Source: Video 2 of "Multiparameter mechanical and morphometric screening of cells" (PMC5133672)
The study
The authors use deformability cytometry, a label-free microfluidic method. Suspended single cells are lined up by inertial focusing in a fast flow (900 µL/min), delivered to a junction where an extensional flow stretches them, and filmed with a high-speed camera. Image analysis then extracts 15 measures of size, deformation, timing and shape, used to classify cell types and states.

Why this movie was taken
It is one of two example movies cited together for human embryonic stem cells (hESCs) before and after differentiation. The label reads "hESC Day14": cells cultured for about two weeks without feeders, in serum-containing medium, to differentiate non-specifically. Which of the 12 lines (UCLA1-12) is shown is not stated. Single greyscale panel of unlabelled cells; no fluorescent marker. The printed clock runs from 0 to 554 µs over 278 frames, about 2 µs per frame. No scale bar is evident; the narrowest channel dimension in the device is 30 µm. The paper does not say which channel parts are in view.

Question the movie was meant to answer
What do the size and shape of a day-14 cell look like as it passes through the device, and how far, if at all, does it deform?

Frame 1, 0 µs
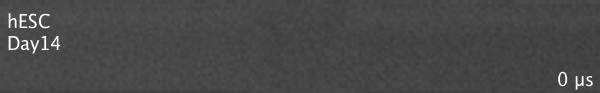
The system is a stream of human cells in suspension, from an embryonic stem cell culture that has spent about two weeks differentiating without feeders in serum. Non-specific differentiation yields a mixed population, so any one cell will represent only itself. Detached from its neighbours and substrate, such a cell usually rounds up under cortical tension. Its resistance to deformation then comes from the actomyosin cortex beneath the membrane, the viscous, crowded cytoplasm and the nucleus, whose stiffness depends on lamins and chromatin packing. In other work, pluripotent cells tend to have open chromatin, little lamin A and a soft nucleus, and differentiation generally stiffens it.

The device lines cells up by inertial focusing and carries them into an extensional flow that pulls on the whole body. The entire record lasts 554 µs, far too short for a cell to rebuild its cytoskeleton or change gene expression, so any shape change will be essentially a passive viscoelastic response of structures already in place.

At 0 µs no cell has entered the view: the field holds only even, grainy medium, with no refracting cell outline. Size, resting shape and deformability therefore remain unmeasured, and this frame serves as the empty baseline.

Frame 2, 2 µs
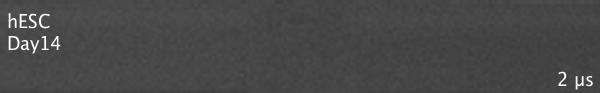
No differentiated cell has reached the imaged stretch of channel by 2 µs: the medium is even and grainy, with no refracting membrane edge. One tiny bright speck, near the limit of detection and far too small to be a cell, shows off the midline, probably a fragment carried in the medium. This tells us nothing yet about a cell's size, cortical stiffness or nucleus.

The short interval does not mean a cell is hardly moving. At 900 µL/min through a channel tens of micrometres across, the fluid probably travels at metres per second, so a cell could cover several micrometres, a large part of its own diameter, between frames. A cell still upstream could therefore come into view abruptly, carried by the flow rather than by any motility of its own.

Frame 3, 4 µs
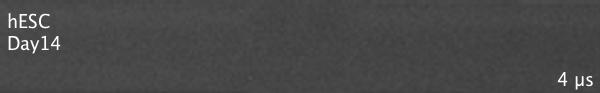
No cell has entered the imaged channel by 4 µs, and the medium shows no refracting cell edge. The only thing moving is the tiny speck of the previous frame, which has shifted both along the channel and a little farther from its midline, as a fragment carried by the flow would; the rest of the faint mottling does not carry over. The differentiated cells' size, resting shape and stiffness are therefore still unknown, and the view says nothing about how the culture has changed over its two weeks.

A gap between cells is expected when they travel as a dilute stream. The wait reflects cell spacing and the moment recording began, not any cell behaviour.

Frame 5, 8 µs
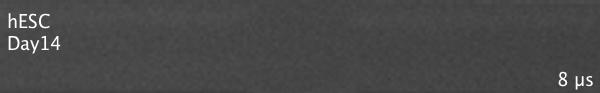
No differentiated cell entered the imaged channel between 4 and 8 µs: the medium shows no refracting membrane edge at either end of the view. Cell size, resting shape and deformability remain unmeasured.

The medium is not perfectly clean, however. The tiny speck seen earlier continues away from the midline, is barely detectable at 6 µs and cannot be found at 8 µs, so the flow is carrying small material sideways out of this stretch. It could be a shed bleb, a bit of cell debris from detachment or a particle from the medium. One such speck in a few microseconds is far too little to judge the health of the suspension, and smaller fragments would be lost in the grain.

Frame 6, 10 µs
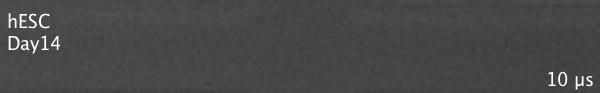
No differentiated cell has reached the imaged channel by 10 µs. The medium is still even and grainy, with no refracting membrane edge, and only the clock has changed, so the cell's size, resting shape and deformability remain unmeasured. The empty view also cannot separate a stiff cell from a soft one, because no cell is yet present for the flow to load.

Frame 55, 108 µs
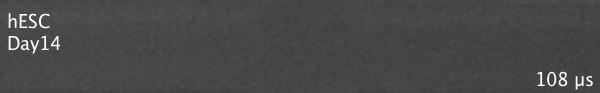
The first differentiated cell has crossed the view and gone: it enters from one inlet at about 20 µs, is pressed and stretched where the inflows meet, and leaves through a side outlet by 96 µs, so the medium is empty again from then to 108 µs. On the way in it covers nearly half its diameter every 2 µs. It starts slightly longer along its travel, with a small trailing bump, and is nearly round by 48 µs, its cortex and interior holding the shape.

After about 56 µs it slows, stops at 66 µs and reverses, then swings from side to side across the junction while drifting toward the outlet. Its height across the channel relative to its length rises to about 1.4 at 66 µs, returns to nearly 1 at 70 µs, and reaches about 1.5 at 80 µs. A surface bump shows on one flank at 72 µs and on the opposite flank at 82-86 µs, so the cell is probably rolling. In simulations of such junctions, a vortex along the outlet axis makes particles spiral outward in this way [PMC10372015]. The return to a round outline may therefore be a flattened cell turning face-on as well as elastic recoil. No rupture is visible.

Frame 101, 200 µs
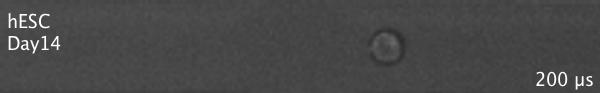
Two more differentiated cells have arrived, from opposite inlets. The first enters at about 118 µs, on the same side as the earlier cell, and stays nearly round until about 150 µs. In the junction it is squeezed along the inflow and drawn out across it, to about 1.8 times taller than long at 160 µs, less at 164 µs, and nearly 2 at 168-172 µs, before leaving by the same outlet at about 184 µs. A small bump, probably a bleb or attached fragment, trails it at 158 µs, lies on the opposite flank at 168 µs and is back on the first flank by 180 µs without tearing off. The cell is therefore turning about once in 20 µs, and part of its changing outline is a flattened body seen from different sides.

The second cell enters from the other inlet at about 172 µs, before the first has left, so cells do not always have the view to themselves. At 200 µs it is still round and moves steadily, about 0.4 diameters every 2 µs, roughly 3 m/s if it is about 15 µm across. That roundness is a baseline set before the opposing flows load it, not evidence of stiffness. It has a small leading bump that fades by 200 µs, and no nuclear boundary can be identified. Both cells are about a quarter wider than the first, which fits a mixed culture.

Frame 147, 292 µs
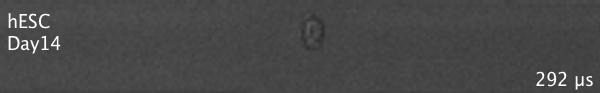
The round cell carried in from the opposite inlet is deformed and lost to the outlet, and another cell follows from the first inlet and begins to flatten. The first slows from about 206 µs, is still nearly round at 212 µs and is narrowed along the inflow by 214 µs. A ragged projection opens from its flank at 220 µs, probably a bleb or membrane pulled out by drag, and at 226 µs the cell is a D-shaped body about twice as tall as long. Similar surface irregularities lie on the other flank by 230-234 µs, as if it is turning. A few tiny specks beside it drift toward the outlet, which could be shed membrane or debris already there. The body itself stays whole and has gone by 244 µs.

The next cell enters by about 246 µs, so it is a different one. It is smaller, more mottled, and at first lengthened along its travel with small trailing projections. It is nearly round at 282-286 µs, its front flattens at 288 µs and slows while the rear keeps advancing, and by 292 µs it is about 1.5 times taller than long. That is the expected compression by opposing fluid, without wall contact. The change takes 4-6 µs, too fast for active remodelling, so membrane folds are probably opening and cytoplasm flowing outward. Refraction prevents identifying its inner outline as nucleus.

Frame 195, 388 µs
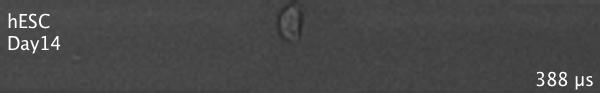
The flattened cell of 292 µs widens again at 294-296 µs, trailing a thin strand, and leaves by 304 µs. After a gap without cells, a new one enters at about 338 µs, stays nearly round until about 374 µs, and is then squeezed and stretched in the junction. Its height-to-length ratio is about 1.6 at 378-380 µs, falls to about 1.3 at 382-384 µs, and reaches nearly 2 as a pointed spindle at 386 µs.

This cell swings across the junction as it is drawn to the outlet, and its flat face changes from one side at 380-384 µs to the other at 388 µs. Its outline covers less area than at rest when narrow and slightly more when broad. Volume cannot change that fast, so the simplest reading is a flattened cell rolling, edge-on in some frames and more face-on in others, as the surface bumps on earlier cells also suggested. Reversible recoil of cortex and cytoplasm may add to it, but a single viewing direction cannot separate the two.

A tiny fragment steadily approaching the junction confirms inflow from that side. No rupture is visible, and the largest ratio seen is a lower bound on how far the cell is really stretched.

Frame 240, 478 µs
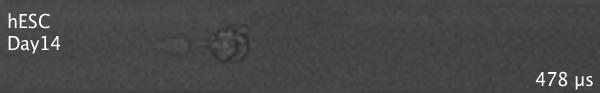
The stretched cell leaves through the same outlet as all earlier ones by about 398 µs, while the tiny fragment travels on and turns into the opposite outlet at 418 µs. It had entered farther to one side of the midline than the cells, so which outlet a body takes probably depends on which side of the dividing stream it arrives. For some 50 µs no cell is present, only a second speck passing from about 432 µs.

A lumpy body then enters at about 450 µs and approaches without measurable stretching: from 468 to 478 µs its lobes keep their arrangement as it advances a steady 0.4 diameters or so every 2 µs. Unlike the nearly round cells before it, it has a curved internal boundary, a separate leading lobe and a small surface bump. It could be two cells still adhering after incomplete dissociation, or one heavily blebbed cell whose membrane has lifted from its cortex.

A faint teardrop follows at nearly the same speed, closing the gap only slightly. A thin strand reaches from the main body toward it, so a membrane tether or released DNA may link them, though no continuous connection is resolved. Its low contrast suggests a cell ghost or fragment with little dense cytoplasm, or defocus. Any deformation of this pair may therefore reflect sliding lobes or tether tension as well as cortical and nuclear stiffness.

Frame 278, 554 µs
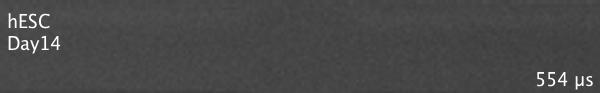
The lumpy body is deformed in the junction but stays together, while its faint companion is drawn out into a thread. From 480 to 490 µs the body slows and spreads across the channel. By 492 µs it is about 1.7 times taller than long, with a strand pulled toward the outlet. At 494-498 µs an internal boundary divides it into two parts lying side by side, but by 500-504 µs only one smooth outline shows, and it leaves whole by about 510 µs. The boundary favours two adhering cells, though a nucleus beside a large bleb, turning in the flow, could look the same.

The teardrop catches up, passes the body and reappears on the far side of the junction at 500-502 µs as a narrow strip. It lengthens across the channel and is a faint thread at 518-530 µs, lost by 532 µs. It resists the same flow far less than the cells do, which suggests a lysed cell or released DNA without an intact cortex. The two travel separately at the end, so any tether between them has probably broken, although a break is not resolved. From 544 to 554 µs only even medium remains.

Across the record, five nearly round cells and one lumpy body passed. All were visibly deformed, the round cells reaching about 1.5 to 2 times taller than long, and none visibly ruptured. All left the view within a few tens of microseconds of stretching, so lasting recovery was not seen.

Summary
Day-14 differentiated hESCs, rounded in suspension, are carried one after another into opposing flows that load the whole body. On this timescale, resistance must come from the existing cortex, cytoplasm and nucleus, because active remodelling is too slow. Five nearly round cells cross the view (about 20-94, 118-184, 172-242, 246-304 and 338-398 µs), then a lumpy body (about 450-510 µs). Four of the round cells and the lumpy body come from one inlet and the third cell from the opposite one. Each advances about 0.4-0.5 diameters per 2 µs, slows, flattens along the inflow within 4-6 µs and lengthens across it. Surface bumps and flat faces change sides in about 10 µs while the cells swing across the junction, so they roll as they stretch. All leave by the same outlet, whereas some tiny fragments take the other. A faint teardrop behind the lumpy body is drawn into a thread and disappears by 532 µs.

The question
The movie answers this largely for shape and partly for deformation. Before the junction the cells are nearly round, some with small bumps, or lumpy; in it, the round cells' height-to-length ratios reach about 1.5 to 2, without visible rupture. Relative size is also clear: resting diameters differ by about a quarter, roughly twofold in volume. Absolute size is not answered, because there is no scale bar; 15 µm was only a plausible assumption. Lasting recovery was not seen. The companion day-0 movie shows more fragments and some material drawn into long spindles and threads, which would fit softer or more fragile undifferentiated cells, but a few examples, without matched size or viability, cannot establish it. In a related study, pluripotent cells were larger and more deformable than neural derivatives [PMC6445007].

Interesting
First, the cells alternate between narrow and broader outlines while a surface bump circles the body. This fits a flattened cell spiralling in a vortex along the outlet axis, as in simulations of such junctions [PMC10372015], with elastic recoil as a possible addition. Confidence is high for the alternation, moderate for rolling and low for recoil. Imaging from two angles, with and without actin disruption by latrunculin, would separate them.

Second, the lumpy body shows an internal boundary under load but leaves whole, while its companion is pulled into a thread. It may be an undissociated doublet or a blebbing cell, trailed by a ghost or DNA. Confidence is high in the contrast, low on identity. Membrane, DNA and viability dyes would distinguish these, and DNase would test the thread.

Third, the cells differ in size, smoothness and surface projections: the two larger cells look smoother than the mottled one that follows. This might reflect mixed lineages or states, but focus and rotation could explain texture; confidence is moderate for size and low for its meaning. Sorting by lineage markers and lamin A, then comparing deformability at matched size, would help.

